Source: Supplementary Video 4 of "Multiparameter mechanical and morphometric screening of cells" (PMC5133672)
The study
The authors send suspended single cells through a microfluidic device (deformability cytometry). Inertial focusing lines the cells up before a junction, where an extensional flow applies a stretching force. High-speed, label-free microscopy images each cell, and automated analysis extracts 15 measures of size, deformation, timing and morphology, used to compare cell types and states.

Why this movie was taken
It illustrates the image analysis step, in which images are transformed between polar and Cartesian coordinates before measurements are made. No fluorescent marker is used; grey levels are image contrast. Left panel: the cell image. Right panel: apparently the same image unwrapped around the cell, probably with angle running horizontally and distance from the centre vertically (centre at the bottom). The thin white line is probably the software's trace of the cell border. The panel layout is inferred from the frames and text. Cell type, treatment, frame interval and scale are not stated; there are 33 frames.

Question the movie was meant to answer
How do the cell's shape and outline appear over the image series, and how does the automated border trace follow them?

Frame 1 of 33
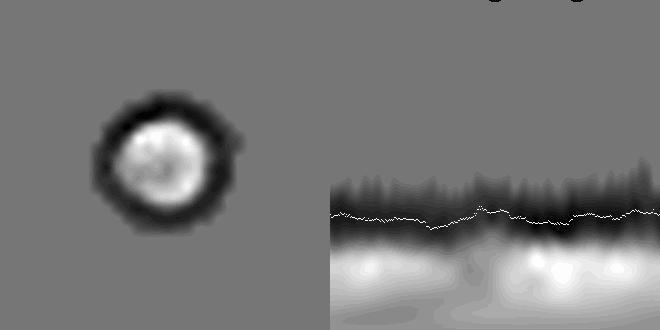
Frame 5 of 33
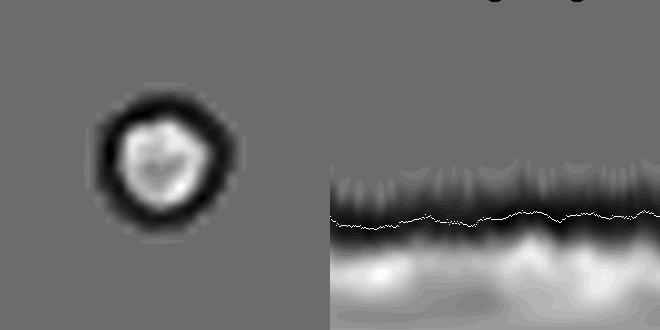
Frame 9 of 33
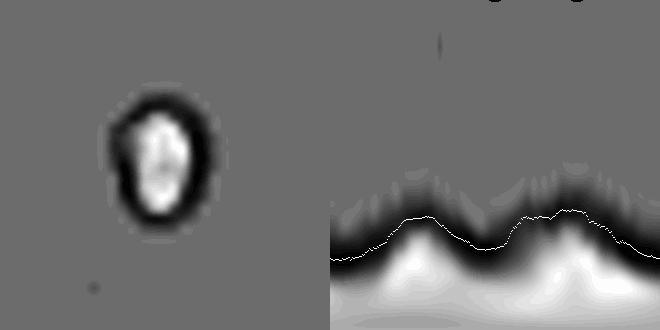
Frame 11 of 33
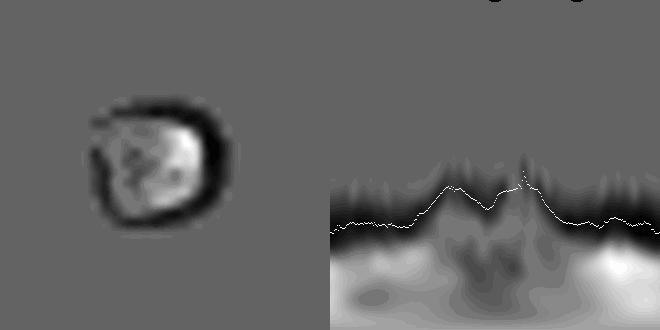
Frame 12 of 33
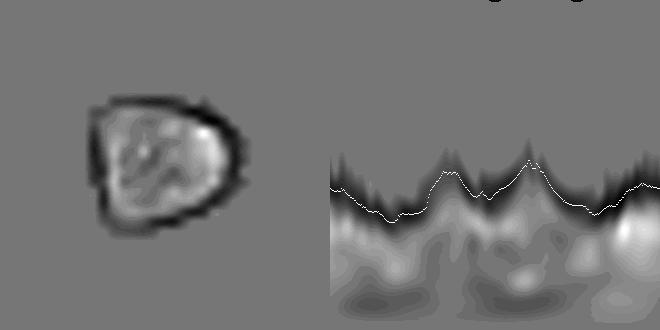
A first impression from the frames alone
Possible switch from a cell squashed into a disc to a cell drawn into a spindle. Seen: by the outer rim, frame 9 is about a quarter to a third narrower than frame 1 but hardly longer. Frame 13 is slimmer still and only modestly longer. By frame 26 the cell is about 1.5 times its starting length, with a width near frame 9's or slightly greater. Established: cells keep nearly constant volume on such short timescales. Inference: at constant volume the unseen depth must grow well beyond the starting diameter in frames 9 and 13, then fall to about the in-plane width or below by frame 26. The first hit would be compression into a disc facing the inlet axis, and real elongation a second, slower stage. One aspect ratio would mix two deformation modes. Rim optics limit this estimate.

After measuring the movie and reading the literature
Stretched cell flattens, then appears to tumble
When a cell meets the opposing flow its outline briefly loses about a quarter of its area, so it probably bulges out of the image plane, but its outline then swings between narrow and wide as if a flattened cell were turning, instead of passing once from disc to spindle.

Depth, on which the claim rests, cannot be measured here: every movie is a single top view. The proposed single switch from disc to spindle also came out against the data.

The observation itself stands. In the one cell of the main movie, frame 9 is 29% narrower than frame 1 and no longer, and its outline has lost 27% of its area. Inner edge, midline and outer edge of the rim agree, so the changing optical ring is not the cause. A near-round cell cannot shrink its outline by turning. If volume is constant, its depth rose about 1.36-fold, which would fit the 30 um minimum channel dimension for the reported median cell of 14-16 um. In Video 2, 5 of 5 usable cells dip to 0.74-0.81 of entry area around their first reversal; entry blur may contribute.

What follows is not steady stretching. Frames 12 and 14 are nearly twice as wide as frame 13 between them, and the triangular outline flips left to right. Cells in Video 2 shuttle across the junction and are narrow near turning points. Either squashing from alternate sides or a turning flattened cell could do this.

A surface mark can separate the two. In Video 2, 3 of 3 cells with a usable bleb or bump show it on the opposite side after a reversal. In cell 2 it leaves the left edge, cannot be seen outside the body for two frames, appears on the right, then lies over the body. Cell 1 is a weaker case, and two cells have no usable mark. A trailing bleb could instead be dragged round by the reversed flow, so turning of the whole body remains inferred.

Other tests are mixed. Contrast differs with travel direction when entry frames are included, but after the first reversal clearly in only two cells, in one frame of a third, and not in a fourth. Periodicity was not significant. The exchange of width and inferred depth holds for frames 12 to 14 but fails at frame 15.

The nearest paper opened simulates a rigid sphere revolving about the outlet axis at similar Reynolds number, and notes oscillating tracks in earlier videos of this assay. Another calls the inertial regime compressive. What remains is the effect on a cell's outline: aspect ratio moves between 0.9 and 2.0 from frame to frame in one cell. The source text and all five figures do not mention it; its Supplementary Information could not be read. Whether it alters published deformability values was not tested.

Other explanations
1. In-plane bouncing between the jets with alternate squashing, no rotation: about 25%. For: narrow outlines fall at x reversals, and mirror flips could come from pushes on alternate sides; turning predicts these too, so they do not decide. A trailing bleb could also be dragged to the other side by the reversed flow. Against: bleb side changes in 3 of 3 marked cells, with passage over the body in cell 2.
2. Clean disc-then-spindle switch (first reader): about 10%. For: depth above 1 early and below 1 late. Against: wide frames 12 and 14 interrupt it.
3. Rim or focus error as the whole cause: under 10%. Three edges agree at frame 9; late depths may be biased.
4. Motion blur inflating entry width: may explain part of the Video 2 dips; at most 9 px in the main movie if entry roundness is the guide.
5. Different cells spliced together: not excluded, unlikely given the steady lengthening.

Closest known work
Nearest: PMC10372015 (opened), simulated rigid sphere in a cross-slot at Re 120. Same: damped oscillation, revolution about the outlet axis in a vortex; it notes that the Gossett et al. videos show beads, droplets and cells oscillating. Differs: rigid sphere, no shape or apparent-width effect; it leaves deformable particles to future work.
PMC6428867 (opened): cross-slot cells; inertial regime 'compressive', shear regime 'stretching'. Same: compression at high flow. Differs: compares flow conditions, not stages in one cell; no depth or rotation in the passages read.
PMC6445007 (opened): deformation kinetics with increases and relaxations; no rotation or depth in the passages read.
Gossett et al. 2012 was not found, so not read.
Left as new: cells whose projected shape swings while a surface mark changes sides.

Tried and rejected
- Threshold masks failed on broken rims; replaced by a rim contour.
- First Video 1/2 segmentation picked up noise; redone for Video 2. Video 1 not recovered.
- Outline direction versus interior/rim brightness: not significant (p 0.21). Versus rim width: rho 0.53, p 0.01, one of several tests tried, 22 frames of one cell.
- Narrow frames have brighter interiors (rho -0.69), but squashing and turning both predict it.
- Contrast by direction with entry frames included was stronger (rim rho 0.60, 37 non-independent frames) than after the first reversal.
- Sixth Video 2 track: trailing debris and unstable contour.

